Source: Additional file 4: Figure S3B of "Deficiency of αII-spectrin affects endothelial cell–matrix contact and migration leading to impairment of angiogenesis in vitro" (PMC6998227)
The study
The authors use siRNA or shRNA to lower αII-spectrin, a scaffolding protein of the membrane skeleton, in cultured human endothelial cells, and examine cell shape, actin, adhesion to matrix, movement and capillary tube formation in vitro.

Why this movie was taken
It belongs to the live analysis of adhesion to laminin. Primary human umbilical vein endothelial cells (HUVECs) expressing GFP-actin (green, reports actin) were transfected with siRNA and filmed by video microscopy after plating. This file is captioned as the αII-spectrin siRNA (Sp siRNA) case; a companion file shows the non-relevant control siRNA. Single panel, one bright cell. The related figure covers about 5 to 30 min after plating, but the movie's frame interval, exact start and end times and scale are not given. The caption cites Fig. 2c, which does not exist; Fig. 2b appears to be meant.

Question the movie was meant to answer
How do the shape, edge, position and actin distribution of an αII-spectrin siRNA-treated cell behave over time after plating on laminin?

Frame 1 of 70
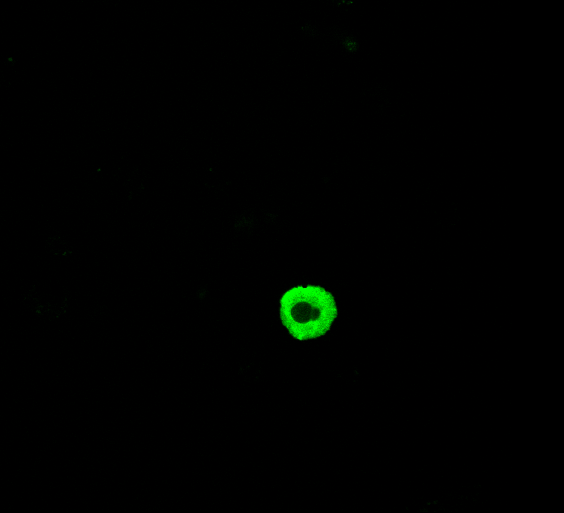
A human endothelial cell newly plated on laminin must turn from a sphere into a flat, anchored cell. In endothelial cells generally, laminin-binding integrins such as α6β1 and α3β1 grip the matrix, Rac and Arp2/3 drive branched actin polymerisation that pushes the membrane outward, and adhesions then couple actin to the substrate so the gained area is held. αII-spectrin, paired with β-spectrin, forms a flexible mesh under the membrane that links actin to membrane proteins and could help organise adhesions and stabilise the edge. This cell received siRNA against it, so the movie tests whether the cell can still extend, hold its edge and stay in place; knockdown in this individual cell cannot be verified here.

At the start the cell is compact and nearly round, at most in an early stage of attachment. GFP-actin fills the cytoplasm as a thick ring without resolvable stress fibres or a distinct cortical band, probably because much of it is unpolymerised, although the strong signal could hide fine filaments. Small scallops and a notch mark the margin, but no broad lamellipodium or polarity has appeared. The large actin-poor centre is probably the nucleus; the smaller adjoining compartment could be a nuclear lobe or a vacuole.

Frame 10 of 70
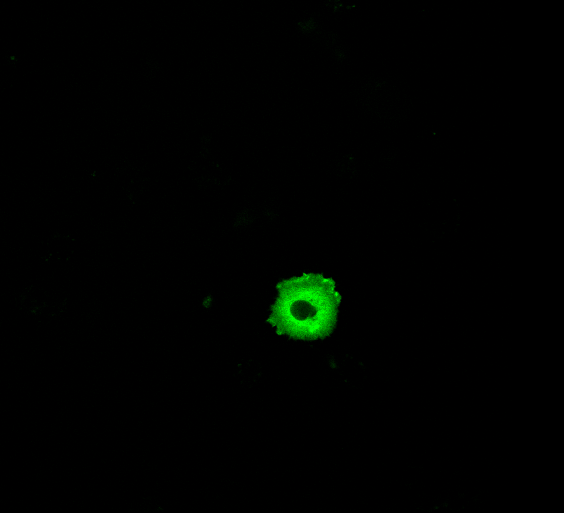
The cell has begun spreading: it gains roughly half again its starting footprint, fastest over the first three frames, by pushing its edge outward on nearly all sides. A thinner, actin-poorer skirt soon surrounds a brighter cell body, which suggests that the cell is flattening at its margin, probably through branched actin polymerisation behind newly engaged integrins. Some of the early change in brightness could be a focus shift.

Advance then pauses around frames 5 to 7 and resumes unevenly. Short-lived GFP-actin-rich patches flare at several sites around the margin; by the end they and the gains sit mainly along the upper margin and one adjoining flank, while a small jagged protrusion pushes out low on the other flank. The lower margin stalls after its early advance. The patches are probably ruffles or folded membrane, where actin assembles but adhesion does not firmly hold the edge; weaker spectrin support is one possible cause, though normal early spreading also ruffles. The nucleus has hardly moved, so the cell is spreading in place. It can therefore still start spreading despite the siRNA treatment, and no stress fibres are visible yet.

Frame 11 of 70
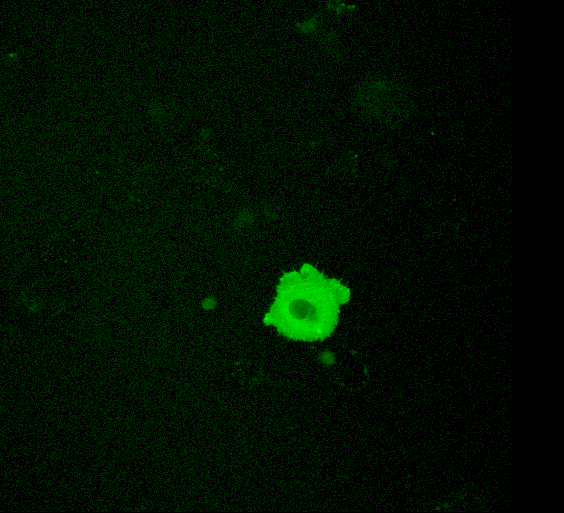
The cell is now concentrating its spreading into a few discrete lobes. Two blunt, flat protrusions have pushed out from the flank and adjacent stretch where the GFP-actin-rich patches sat, and the small jagged protrusion on the opposite flank has become a smaller knob, while the lower margin has scarcely moved. The lobes are probably local lamellipodia, where Rac-driven branched actin outpaces membrane tension. Fine spikes beside them could be filopodia or retraction fibres; one frame cannot tell which. The patches were therefore probably sites of continuing actin assembly, not only folds that failed to hold.

Detection is abruptly more sensitive here, with a noisier background and a brighter nucleus, so the evened-out GFP-actin is not evidence of redistribution, and thin edges may simply be easier to see. The steady lower margin suggests that the lobes are real growth, but the new area is about six times that of the preceding step, so a time gap is likely. The nucleus stays put, so the cell has extended without migrating.

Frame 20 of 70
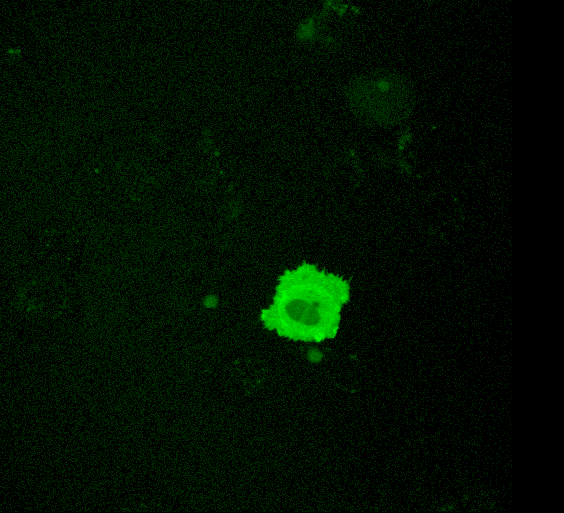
The cell is now filling in between its lobes rather than pushing them farther. The indentation between the two broad lobes closes steadily as the edge there advances, while their tips gain little, leaving an almost continuous lamella. The opposite knob broadens into a flat lobe. The extensions are therefore held, probably because integrin adhesions at the lobes anchor the neighbouring membrane while branched actin fills the gaps. The lower margin still barely advances, and the cell stays in place.

Spikes at one lobe's corner reach ground the cell had not covered before, so these are more likely filopodia than retraction fibres. Faint GFP-actin arcs mark where the thin lamella meets the thicker body; they could be early transverse arcs or simply a thickness boundary, and no clear stress fibres have formed.

The actin-poor nuclear region widens into two unequal parts divided by a thin seam, probably as a lobed nucleus, or two nuclei, flattens, although a focus change could contribute. The earlier adjoining compartment was therefore probably the smaller part. From about frame 18 a separate, small actin-poor spot appears where the seam meets the nuclear edge; it could be a vacuole or a small nuclear fragment.

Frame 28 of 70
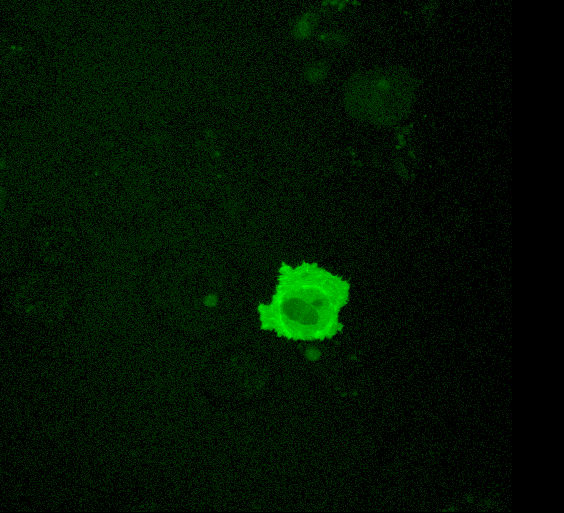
The cell keeps gaining area slowly, at nearly the earlier pace, while its central actin becomes more organised. A GFP-actin-rich ring sharpens between the flat lamella and the central body, as the cytoplasm inside it dims. This strengthens the earlier reading of transverse arcs: actin carried inward from the edge is probably being bundled by myosin II, although thinning of the body would also make the ring stand out. Stress fibres crossing the cell are still not evident.

At the margin, gains are local. The knob-derived lobe broadens and squares off, while a small new protrusion grows beside the upper lamella. At the lower corner, a GFP-actin-rich patch disappears as the edge draws in slightly, and a small bud follows nearby. Protrusion thus continues without spreading evenly, perhaps because adhesions hold only some sites; reduced spectrin could contribute, but this cell alone cannot show that.

The nucleus remains central, so there is no migration. Its internal seam persists, so a lobed nucleus and two touching nuclei both remain possible; the small separate compartment could be a vacuole.

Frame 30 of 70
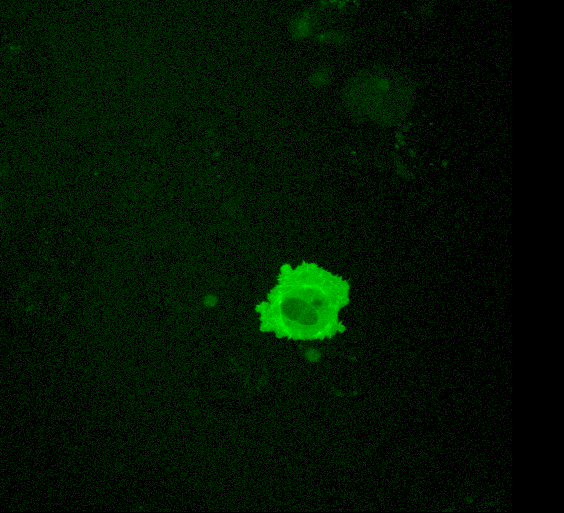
The cell speeds up its local spreading, gaining about 4% of its area in two frames, roughly two to three times the pace just before. The main gain is in the inward bend between the knob-derived lobe and the upper lamella, where the edge moves out in two successive steps and nearly bridges them. This repeats the earlier infilling between the broad lobes: anchored neighbours probably support the intervening membrane while branched actin pushes it forward.

The knob-derived lobe also extends at its upper corner, and the bud at the lower corner enlarges. Both tips become rounded, as does the formerly pointed protrusion beside the upper lamella. These could be small ruffles or blebs, in which pressure lifts membrane off a weakly attached cortex. Reduced spectrin might favour blebbing, but GFP-actin cannot separate the two here, since unpolymerised actin would also fill a bleb.

The lower margin, GFP-actin ring and nucleus barely change, so the cell is reshaping its edge without migrating or visibly reorganising its central actin.

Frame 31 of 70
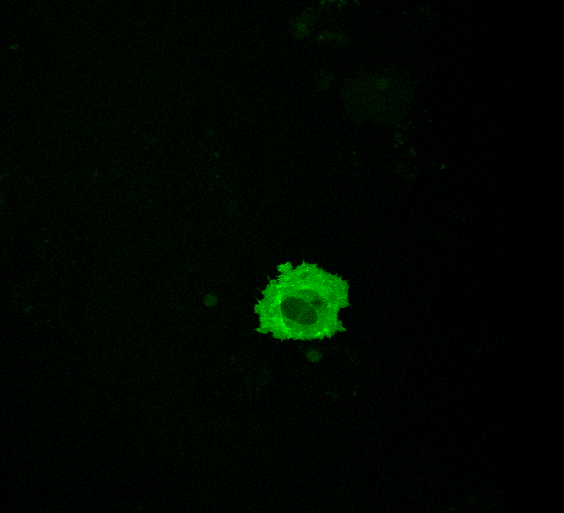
The cell closes the bend between the knob-derived lobe and the upper lamella, turning that flank into a nearly continuous flat margin. Thin spikes carrying GFP-actin now reach past the previous outline there. They appear even though detection has become less sensitive, so they are real extensions, most likely filopodia of bundled actin that probe the laminin ahead of the sheet. The newly covered area is about twice that of the preceding frame, so another time gap is possible.

The rounded bud at the lower corner has become angular and pointed, which favours actin-driven protrusion over a lasting bleb there. The upper knob stays lumpy and could still be a ruffle or bleb.

Bright GFP-actin streaks beside the nucleus and patches inside the lower margin stand out, but the changed detection probably reveals them, so new bundling cannot be claimed. The nuclear seam remains in place. The lower margin and nucleus hold position: spreading continues without migration.

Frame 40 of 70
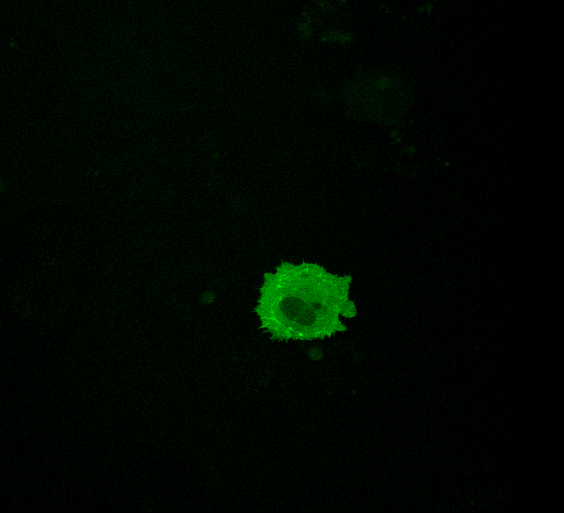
The cell gains about 8% more area, nearly all before frame 37, as it consolidates one side of its edge and opens a new protrusion on the other. The lumpy upper knob broadens and merges into the lamella, so it was more probably an actin-driven protrusion than a lasting bleb. The flank formed from the first knob fills out between its spikes into a convex, finely toothed margin, as if filopodia give the advancing sheet points to fill between. The pointed corner below that flank is drawn in, so not every extension is held.

On the opposite flank, the lamella's lower corner grows out over the notch into a narrow-necked lobe, while its upper corner extends to a point with a brief GFP-actin-rich tip. The lobe starts rounded, turns angular and pointed midway, and is smooth and rounded again at the end. This changing outline and gradual growth favour an actin-driven lamellipodium or ruffle, although its final shape still resembles a bleb.

The GFP-actin ring and streaks beside the nucleus become less distinct, leaving fine streaks and bright spots near the lower margin. The arcs may be dispersing as the body thins, though focus or bleaching could contribute. The nucleus stays put: local turnover of the edge still produces no migration.

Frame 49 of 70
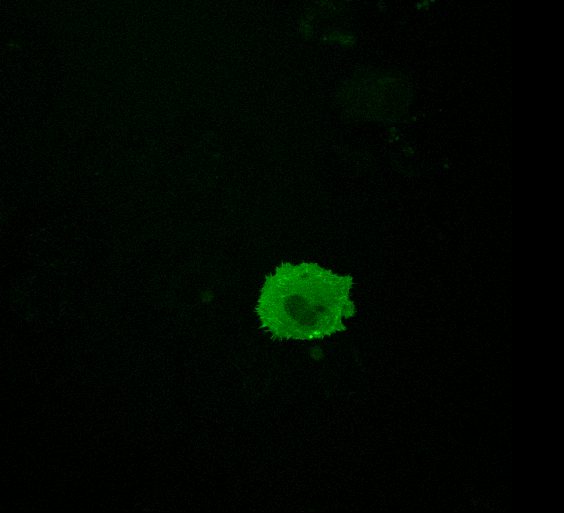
The cell is holding its spread area and smoothing its outline, with almost no net outward growth. The projecting corner between the spiky flank and the upper lamella is drawn in slightly, while the edge fills in a little on the opposite slope and around the neck of the new lobe. That lobe turns angular early, then widens at its base and joins the margin above it while its tip gains nothing. Its persistence favours a small adherent lamellipodium, although a bleb that rebuilt its actin cortex could look similar.

Fine GFP-actin streaks now run roughly parallel to the upper and lobe-side margins, probably peripheral arcs, while those below the nucleus fade; a focus change could contribute. A bright spot inside the lower margin creeps toward the lobe side by about a quarter of the nucleus's length, then brightens beside a second one late on. These may be actin clusters carried by cortical flow, or small ruffles.

The nucleus shifts slightly the same way without changing shape, while the outline stays put, suggesting internal rearrangement rather than migration. Short spikes still ring much of the edge.

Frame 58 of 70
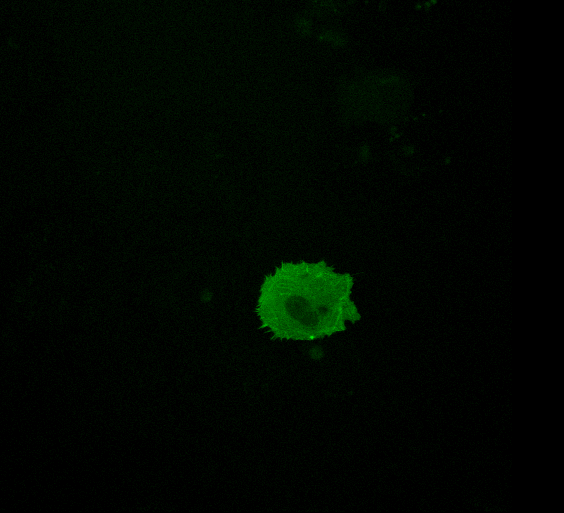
The cell holds most of its margin while renewing protrusion at two sites. The lobe beside the notch, whose tip had stalled, advances again steadily through most of the interval and tapers outward from a broad base. This continued growth strengthens the case for an adherent lamellipodium over a bleb. The upper margin also pushes out a small, toothed shoulder on the lobe-side slope, and a very thin thread reaches beyond the nearby corner, probably a filopodium.

Behind the lobe, a GFP-actin streak follows the old edge, while fine parallel streaks become clearer in the upper lamella away from the lobe. These are probably arcs bundled by myosin II, although focus could help reveal them. One of the paired bright spots fades early and the other stays almost fixed, so these were probably short-lived actin clusters or ruffles, with less support for steady cortical flow.

The opposite spiky flank and lower margin barely move, and the nucleus creeps only slightly toward the lobe, so the cell has still not migrated.

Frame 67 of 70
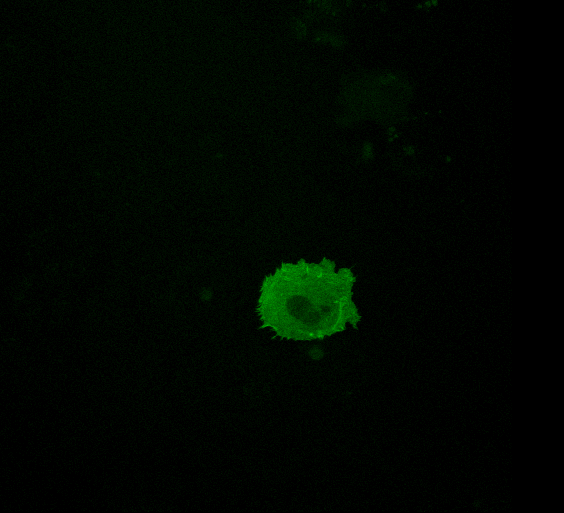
The cell keeps extending the lobe beside the former notch until about frame 64, then shifts its protrusive activity to the upper margin on the lobe side. The lobe's end splits into short spikes and then draws back slightly, and the margin joining it to the corner above straightens: the infilling seen earlier between anchored points. Its spikes further favour an adherent lamellipodium over a bleb. Late in the interval, a tongue that becomes toothed, a small bump and a rounded knob rise from the upper margin. The first is probably branched-actin protrusion; the smooth knob could be a bleb or ruffle.

On the side away from these protrusions, the lower corner withdraws between its spikes, leaving them longer. These spikes are probably retraction fibres held by lasting adhesions, so the cell is now giving up ground on one side while gaining it on the other.

Behind the lobe, the GFP-actin streak lengthens into a curved band, probably a myosin-II-bundled arc marking the lamella's inner boundary. The fine parallel streaks on the opposite side fade, though focus could contribute. Near the lower margin, the bright spot flickers and is intermittently paired, without steady inward movement.

The rest of the spiky flank and lower margin hold. The nucleus continues its slight creep toward the lobe, too small to count as migration.

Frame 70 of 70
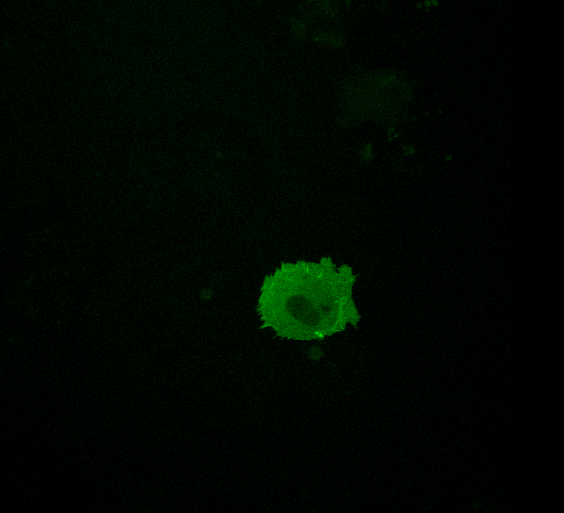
The cell ends the movie still remodelling its edge in place. The rounded knob at the upper lobe-side corner becomes angular and toothed within a frame or two, which favours an actin-driven protrusion or unfolding ruffle over a lasting bleb. The neighbouring toothed lobe edges outward slightly and turns blunt, while the small bump is absorbed as the margin beside it fills in. The notch lobe and the curved GFP-actin band behind it hold, and the lower corner opposite withdraws a little more.

Near the lower margin, the paired bright spots give way to one brighter spot and then a tight pair, closer to the lobe side. Actin clusters may be merging, perhaps through cortical flow, but this sideways change gives little support to inward flow.

Overall, this siRNA-treated cell spreads to about 2.7 times its starting footprint, fast at first and then mainly by filling gaps between protrusions. Its nucleus creeps toward the notch lobe by only about a seventh of its length after frame 40, with no migration and no clear stress fibres crossing the cell. Whether reduced spectrin causes the jagged, uneven edge requires control cells and confirmed knockdown.

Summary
A freshly plated endothelial cell spreads by pushing its edge with polymerising actin while integrins grip laminin; myosin II typically bundles actin behind the edge. The frame interval is unknown, so times are frame numbers. At frame 1 the cell is compact, with GFP-actin filling its cytoplasm. By frame 10 it has spread on nearly all sides, with a thinner skirt. From frames 11 to 20 it extends discrete lobes and fills the gaps between them, roughly doubling its starting footprint; a time gap before frame 11 is likely. GFP-actin arcs ring the body most clearly around frames 28 to 31, then fade. Slow gain continues to about frame 36 as the opposite flank fills in behind filopodia-like spikes and a lobe grows over the notch. Frames 40 to 49 smooth the outline with almost no net gain. The lobe then advances again until about frame 64, and upper protrusions appear by frame 67, while the lower corner opposite withdraws between its spikes. The final footprint is about 2.7 times the first. The lower margin scarcely advances after the first frames, the nucleus creeps only slightly, and no clear stress fibres cross the cell.

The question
The movie answers this partly. It shows one siRNA-treated cell changing from compact and nearly round to a flat, irregular, spiky shape (frames 1, 20, 31, 49 and 70). Its edge protrudes locally and unevenly, holds most gains, and remains active at the end. It spreads without migrating. GFP-actin moves from an unresolved cytoplasmic ring to transient arcs, peripheral streaks and a late curved band (frames 28 to 31, 49 and 67 to 70), although detection and focus changes limit this reading. In the companion control movie, the bright cell is already spread at its first frame, carries broad GFP-actin-rich crescents at its edge and shifts position as its rear withdraws; a dimmer control cell instead spreads in place and becomes nearly round. The siRNA cell lacks the broad crescents, but staying in place is not unique to it. The two movies are not matched in time after plating. They cannot give rates, confirm knockdown, or show that reduced αII-spectrin causes the uneven edge; that needs many cells. In Src-transformed fibroblasts, αII-spectrin knockdown slowed adhesion and reduced migration [PMC4382279].

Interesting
The lower margin hardly advances while the rest spreads, and a GFP-actin spot just inside it persists from about frame 37, flickering, sometimes paired, and creeping toward the notch lobe (frames 40, 49 and 70). Local adhesion may be weak, or contractility high. The asymmetry is clear; the cause is a guess. Imaging paxillin and phosphorylated myosin light chain, or plating on patterned laminin, would test it.

A curved GFP-actin band lies just inside the former notch edge after the lobe grows past it (frames 58 to 70). It may be a contractile edge cable retained as an inner arc. I am fairly sure of the position, less of the origin. Live myosin II and LifeAct imaging, with laser cutting to measure tension, would help.

The nucleus looks two-part, with a seam that persists from about frame 12 to the end, and a separate small actin-poor spot lies beside it from about frame 18. The compartment beside the nucleus at frame 1 is probably the smaller nuclear part rather than this spot, but the link across frame 11 is uncertain. The spot could be a micronucleus or vacuole, and the nucleus lobed or double; I cannot decide. DNA and lamin labels would identify them, and counts in control and siRNA cells would show any link to treatment.

